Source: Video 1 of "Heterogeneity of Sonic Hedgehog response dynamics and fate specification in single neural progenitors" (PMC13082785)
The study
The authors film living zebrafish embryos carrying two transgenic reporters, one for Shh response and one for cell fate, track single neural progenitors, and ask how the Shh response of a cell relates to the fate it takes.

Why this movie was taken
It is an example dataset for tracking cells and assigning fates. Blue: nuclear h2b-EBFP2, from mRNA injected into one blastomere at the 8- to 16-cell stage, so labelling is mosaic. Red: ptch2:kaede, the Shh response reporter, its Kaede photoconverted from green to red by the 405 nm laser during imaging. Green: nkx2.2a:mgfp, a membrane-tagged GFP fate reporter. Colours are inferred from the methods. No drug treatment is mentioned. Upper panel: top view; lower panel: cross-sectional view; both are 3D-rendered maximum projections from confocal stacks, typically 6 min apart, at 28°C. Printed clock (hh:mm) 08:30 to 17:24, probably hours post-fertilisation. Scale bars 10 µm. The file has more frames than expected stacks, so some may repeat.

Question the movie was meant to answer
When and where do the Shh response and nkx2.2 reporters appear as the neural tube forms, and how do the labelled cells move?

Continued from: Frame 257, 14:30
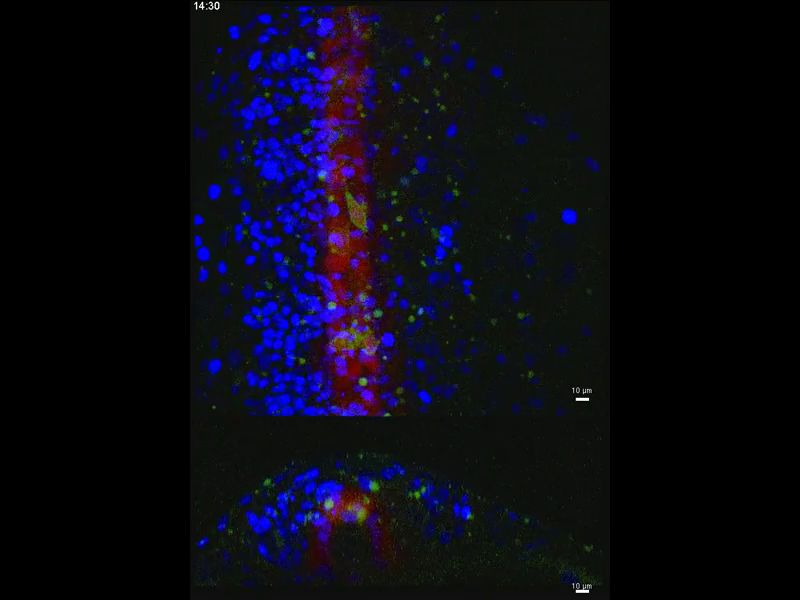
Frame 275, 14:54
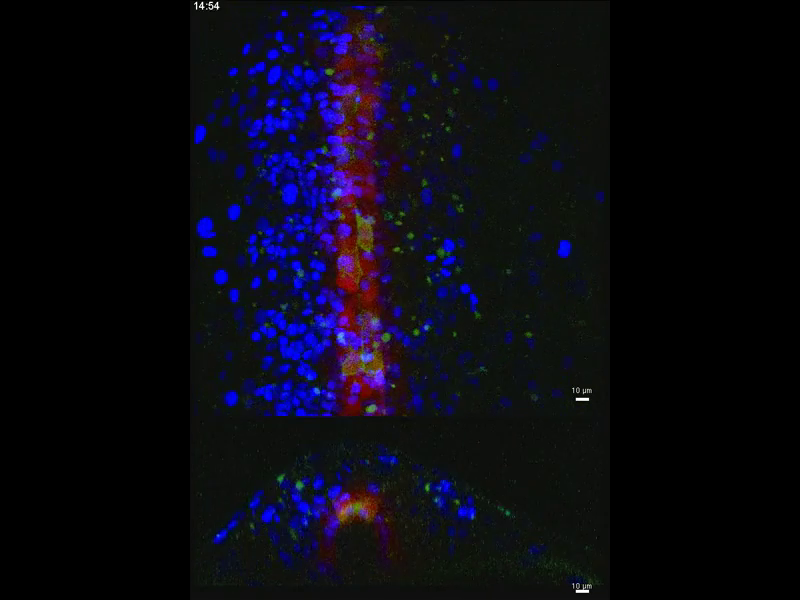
More medial progenitors are switching on the fate reporter, and the one I doubted at 14:30 now looks genuine. The haloed nucleus behind the spindle-shaped cell gains a tapered mGFP outline, roughly 30 µm long and abutting that cell, as expected of membrane-tagged nkx2.2a:mgfp rather than green Kaede alone. The rear group's mesh sharpens into cell-like borders, and the dim patches toward the band's other end begin to show mesh of their own. Fate expression therefore starts patchily among responders, but neighbours still without mGFP may simply be delayed.

In section, mGFP joins into a cap directly over the presumed notochord, with Kaede extending slightly farther dorsally. This fits a higher threshold for nkx2.2a than for *ptch2*, and these are probably floor-plate cells.

Most cells share a drift of about 12-16 µm along the axis. The densely labelled flank's outer cells also move about 13 µm inward against the midline's 8-10 µm, and the crest rises about 6 µm further above the cap, consistent with continued keel formation.

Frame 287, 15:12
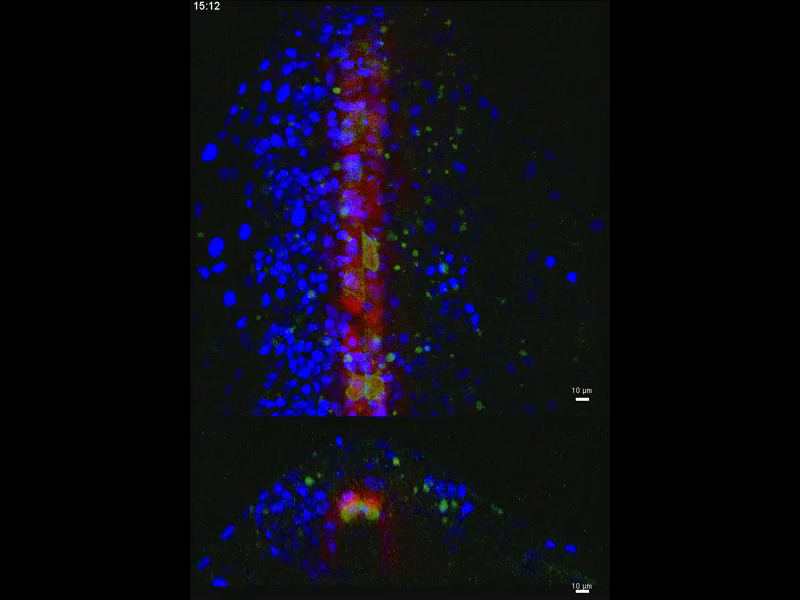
Medial progenitors continue to build the fate reporter, mostly where it had already started. The spindle-shaped cell gains a sharper, stronger nkx2.2a:mgfp outline, its partner behind keeps a thinner one, and the rear group resolves into two bright patches either side of the midline. A patch toward the band's other end strengthens too, and faint membrane-like lines now run along the midline between these sites, so intervening Kaede-positive cells may be starting. Persistent differences between neighbours fit staggered onset.

In section, mGFP becomes two lobes over the presumed notochord, with ptch2:kaede extending above. The axial drift has probably brought the spindle cell into this view beside its partner, so the apparent strengthening is not all new expression. The ventral position still supports floor-plate identity.

Midline cells share about 16 µm of axial drift, and dense-flank cells move about 7 µm inward against the midline's 4-5 µm, so convergence is slow. The crest still rises by roughly 8 µm, though passing tissue may contribute. Far out on the sparse flank, one superficial nucleus becomes two, about 20 µm apart, probably by mitosis in the covering epithelium.

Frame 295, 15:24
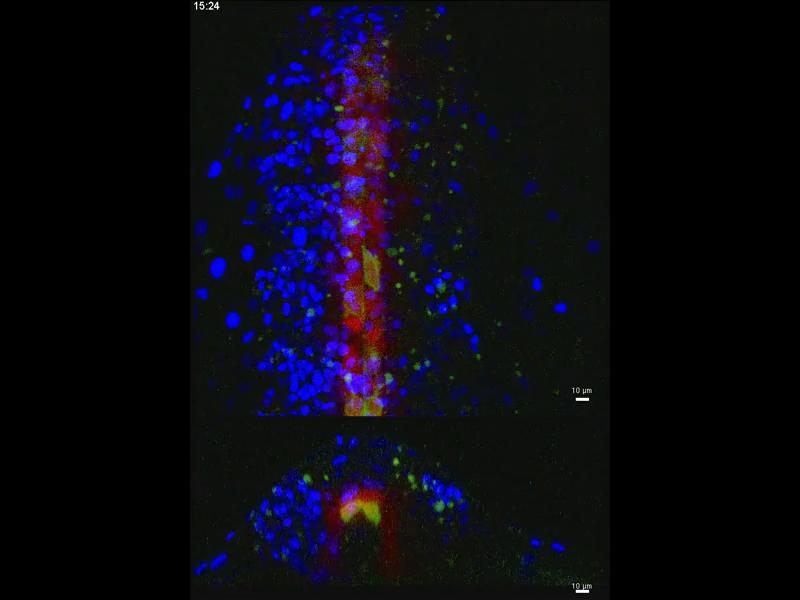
Medial progenitors largely hold their fate pattern while cells across the view move together along the axis. The midline, flanks and most nuclei shift about 12-16 µm in 12 minutes, so most apparent change along the ptch2:kaede band is passage; the bright rear nkx2.2a:mgfp pair is leaving the field. The spindle-shaped cell keeps its outline, length and signal level, and its partner stays thinner-edged. The patch toward the band's other end brightens only slightly, with no convincing new onset among other responders.

In section, the mGFP lobes deepen into an inverted V draped over the presumed notochord. The spindle and its partner, on either side of the midline, are probably crossing this view, so passage may explain the change better than ventral progenitors moulding around the rod. Paired lobes would suit lateral floor plate, where nkx2.2a is expressed in zebrafish, but membrane label alone cannot exclude medial cells.

Outer dense-flank nuclei move only 2-4 µm inward, and the crest barely rises. Far out on the sparse flank, the two probable daughters separate to about 25 µm and move 8-11 µm inward, faster than nearby nuclei. A dense-flank nucleus condenses into a small bar, possibly entering mitosis.

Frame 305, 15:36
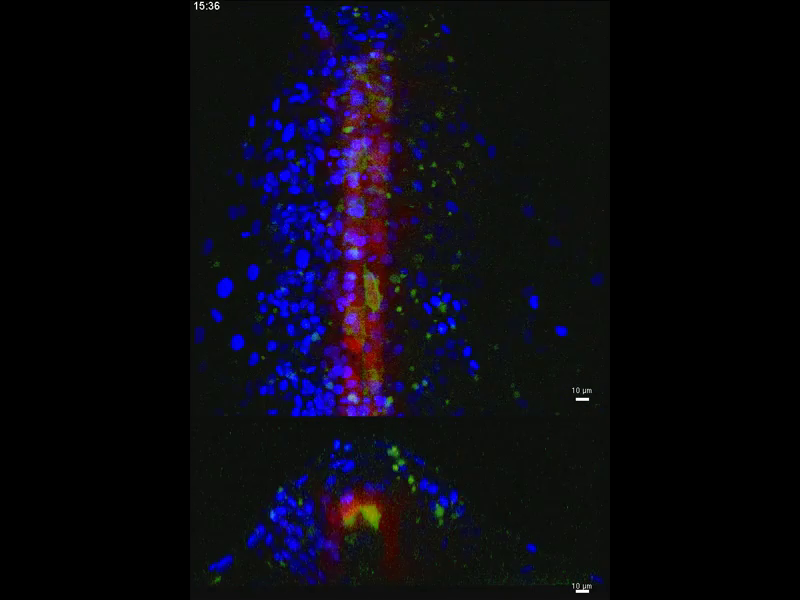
Medial progenitors toward one end of the ptch2:kaede band keep adding fate signal while the whole tissue slides about 15-16 µm along the axis, a little faster than over the previous 12 minutes. Midline and flank cells travel together, so little of this motion is convergence. The spindle-shaped nkx2.2a:mgfp cell keeps its outline, its signal level, its length of about 34 µm and its contact with its partner. Toward the other end, cells in the faint mGFP patch travel with their neighbours and strengthen by roughly a quarter above background, while the spindle stays level, so more responders are probably turning on *nkx2.2a*. The end of the ptch2:kaede band also moves with the cells, so it probably marks a regional change in response or tissue depth.

In section, the mGFP lobes become unequal and their V shallower, so its deepening at 15:24 was probably due to axial passage rather than moulding around the presumed notochord.

Outer dense-flank cells still edge inward about 3 µm, but the crest does not rise. The probable daughters separate to about 30 µm, while their fast inward movement nearly stops. The condensed dense-flank nucleus remains a bar, so mitosis is unconfirmed.

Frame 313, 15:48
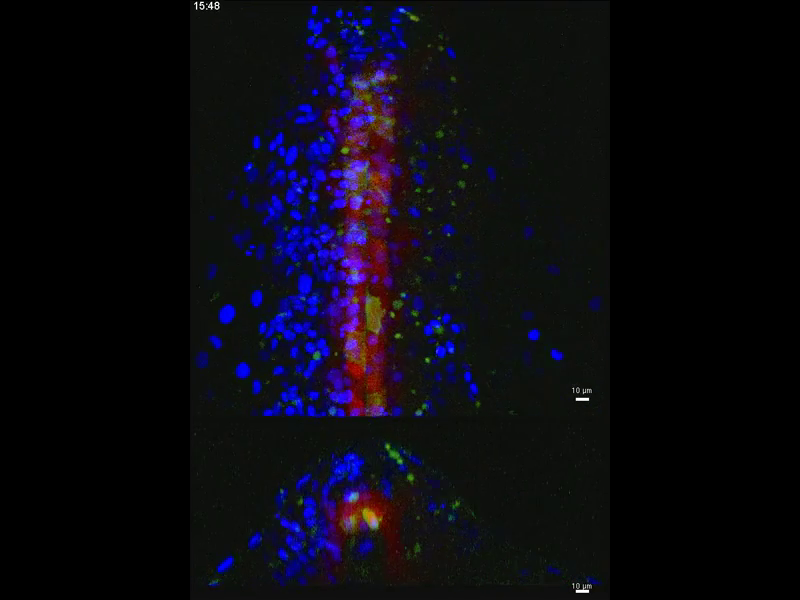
Medial progenitors at the far end of the ptch2:kaede band continue to switch on the fate reporter as the tissue slides along the axis slightly faster and, this time, unevenly. Tracked cells in the far patch strengthen by about a quarter to a half above background and gain crisper membrane outlines, while the spindle-shaped cell stays level; their Kaede rises much less, so this is probably new mGFP rather than a change of depth. Dense-flank nuclei toward that end move about 16 µm, and those beyond the spindle about 20 µm, so slow axial extension probably adds to the shared drift. Outer dense-flank cells edge inward only 2-4 µm, and the crest does not rise.

The spindle-shaped nkx2.2a:mgfp cell keeps its position in the band but looks broader and blunter at its tapered end, possibly changing shape.

In section, one mGFP lobe dominates, probably because the spindle cell is passing without an equal partner, and a faint labelled nucleus appears in the dark core, probably a notochord cell, so the core is cellular rather than empty.

The two probable daughters close from 30 to about 23 µm, so their separation has reversed. The condensed dense-flank nucleus stays small without clear daughters, making cell death a reasonable alternative to mitosis.

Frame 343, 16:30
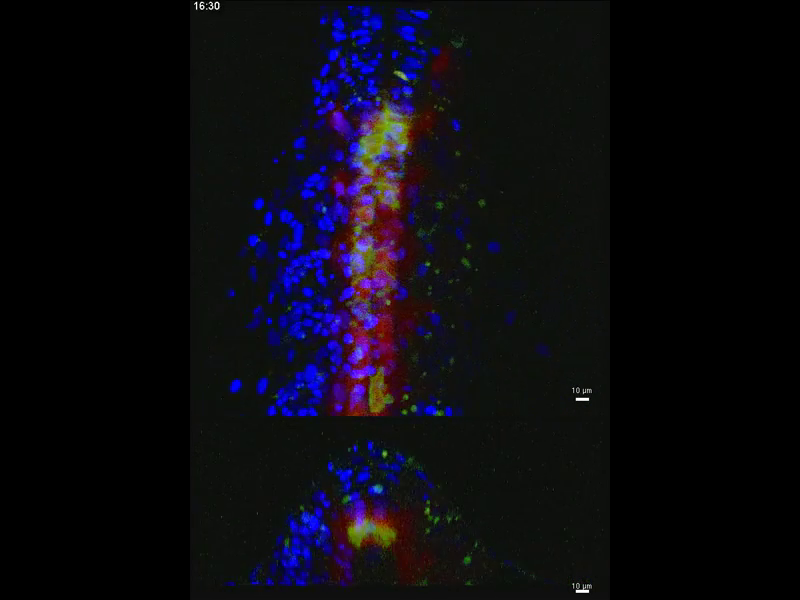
Medial progenitors at the far end of the ptch2:kaede band now build strong nkx2.2a:mgfp, making this the largest fate-reporter gain since 14:54. The mesh there brightens from about 15:48 into a continuous patch that still outlines nuclei, as membrane label should. Two cells or small groups that can be followed nearly double their mGFP while their Kaede rises by only about a quarter, so the gain is probably local expression rather than green Kaede or a change of depth. Nearby flank cells travel about 52-60 µm along the axis while the patch's end advances only about 25 µm, so additional mGFP-positive tissue appears behind it. This could be spread into new cells or curved tissue entering the imaged depth.

In section, paired mGFP lobes join in a saddle over the presumed notochord. The highest labelled nuclei sit about 8 µm higher and now stack at several depths above this cap, but the tissue surface itself hardly rises, so the keel's height is probably levelling off.

The spindle-shaped cell bulges sideways, then narrows, keeping its mGFP as it travels about 60 µm toward the field edge.

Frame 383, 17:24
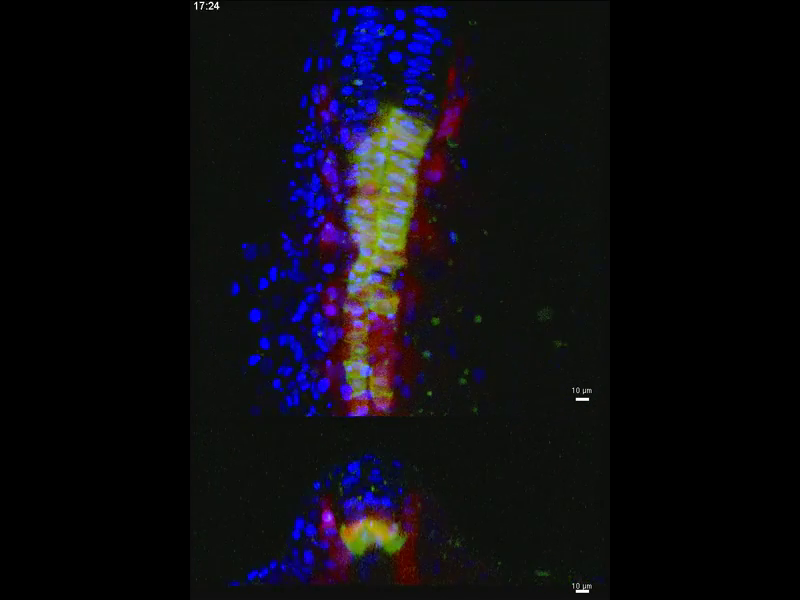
Medial progenitors now form an ordered bilateral epithelium: mGFP outlines two rows of cells stretched across the axis, with transverse nuclei, meeting at a midline seam. Zebrafish neural keel cells elongate toward the midline this way before a lumen opens.

The strong nkx2.2a:mgfp stretch grows to about 125 µm, but its far edge, shared with ptch2:kaede, stays nearly fixed while flank nuclei travel roughly 80-95 µm. Much of the added length is therefore probably curved tissue entering the imaged depth. Cells already at the patch's trailing border gain only about a quarter more mGFP and level off by 16:54. Local build-up is clearer in a trackable mid-band cluster, which brightens from about 16:54 while moving some 85 µm; cells across the seam follow. The spindle-shaped cell has left.

In section, mGFP drapes over the presumed notochord, strongest in its ventrolateral lobes, with Kaede reaching more dorsally, consistent with *nkx2.2a* needing stronger Shh. Nuclei above form a narrower column, but the flanks have almost stopped converging. Kaede-positive adaxial cells resolve individually alongside, probably slow-muscle precursors.

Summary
Neural progenitors move toward the midline while Shh, probably from the underlying notochord, induces a response and later a ventral fate programme. The first view, at 08:30, is thin tissue over yolk; small-nucleated embryonic cells fill the field by 09:24, already converging as they arrive. Convergence and extension then narrow and lengthen the tissue, inward speed rising with distance from a nearly stationary midline, and some cells probably divide without leaving the flow. Lengthwise stretching has nearly ended by 14:00; narrowing slows through 14:00-15:30 and is almost over by 16:30.

Individual cells are hard to assign when ptch2:kaede first appears, doubtfully at 11:36 and clearly by 12:06, as a medial band. By 13:06, Kaede also marks paired columns, probably adaxial mesoderm, around a dark core. Faint nkx2.2a:mgfp speckle appears from about 13:12, becomes convincing in a few medial cells by 13:48-14:00, then builds patchily among responders. The crest begins to rise at about 12:36, and tissue above the Kaede peak thickens from roughly 18 to 54 µm by 15:24, probably forming a keel.

By 17:24, elongated cells meet in two rows at a midline seam, with mGFP draped over the presumed notochord and Kaede reaching more dorsally. Late axial drift brings new tissue into view, so part of the signal gain is passage, but tracked cells also brighten. No lumen is evident.

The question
The movie answers this partly. Shh response is detectable first, in medial cells above the presumed notochord (12:06, established at 13:06); nkx2.2a:mgfp appears within that domain one to two hours later (faint at 13:12, convincing by 14:00) and is extensive by 17:24. Because the reporters mature and are detected differently, this is the order of detection, not of gene activation. Labelled cells converge and extend (before 09:24 to about 13:00), then gather into a narrower, taller column (12:36-15:24) that changes little in height afterwards. Mosaic labelling, projection, drift and possible unconverted green Kaede prevent firm single-cell links. The frames do not show whether response level predicts fate; that needs three-dimensional tracks and measured intensities.

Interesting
1. Neighbouring responders start nkx2.2a:mgfp at different times. The spindle-shaped cell brightens from 13:12 and levels off by about 15:12; the cell behind it carries at least as much Kaede but only about a third of its mGFP at 14:30. They may differ in Shh history or competence, or in reporter detection. I am fairly sure of the patchiness, not of its cause. Track Kaede and mGFP per cell, using a faster *nkx2.2a* knock-in reporter and timed cyclopamine.

2. Kaede-positive columns beside the dark core appear by 13:06 and resolve into cells by 17:24. They are probably adaxial slow-muscle precursors sharing the notochord's Shh with the neural plate; adaxial *prdm1a* depends on Gli activators (PMC3828767). Confidence is fairly high. Test with Prdm1 and slow-myosin staining, and notochord or Shh loss.

3. Of four nuclei from two probable mitoses at 11:06-11:18, three stay close and reach the edge of the Kaede band as a lengthwise file by 14:00, while the fourth is carried from about 16 to 43 µm away along the axis. Axial stretching may thus place close relatives at different positions along the body but a similar distance from the Shh source. Their kinship and tissue layer are uncertain. Test with a membrane marker and photoconverted single-cell clones, comparing dispersal and fate in wild-type and Wnt/PCP mutants.

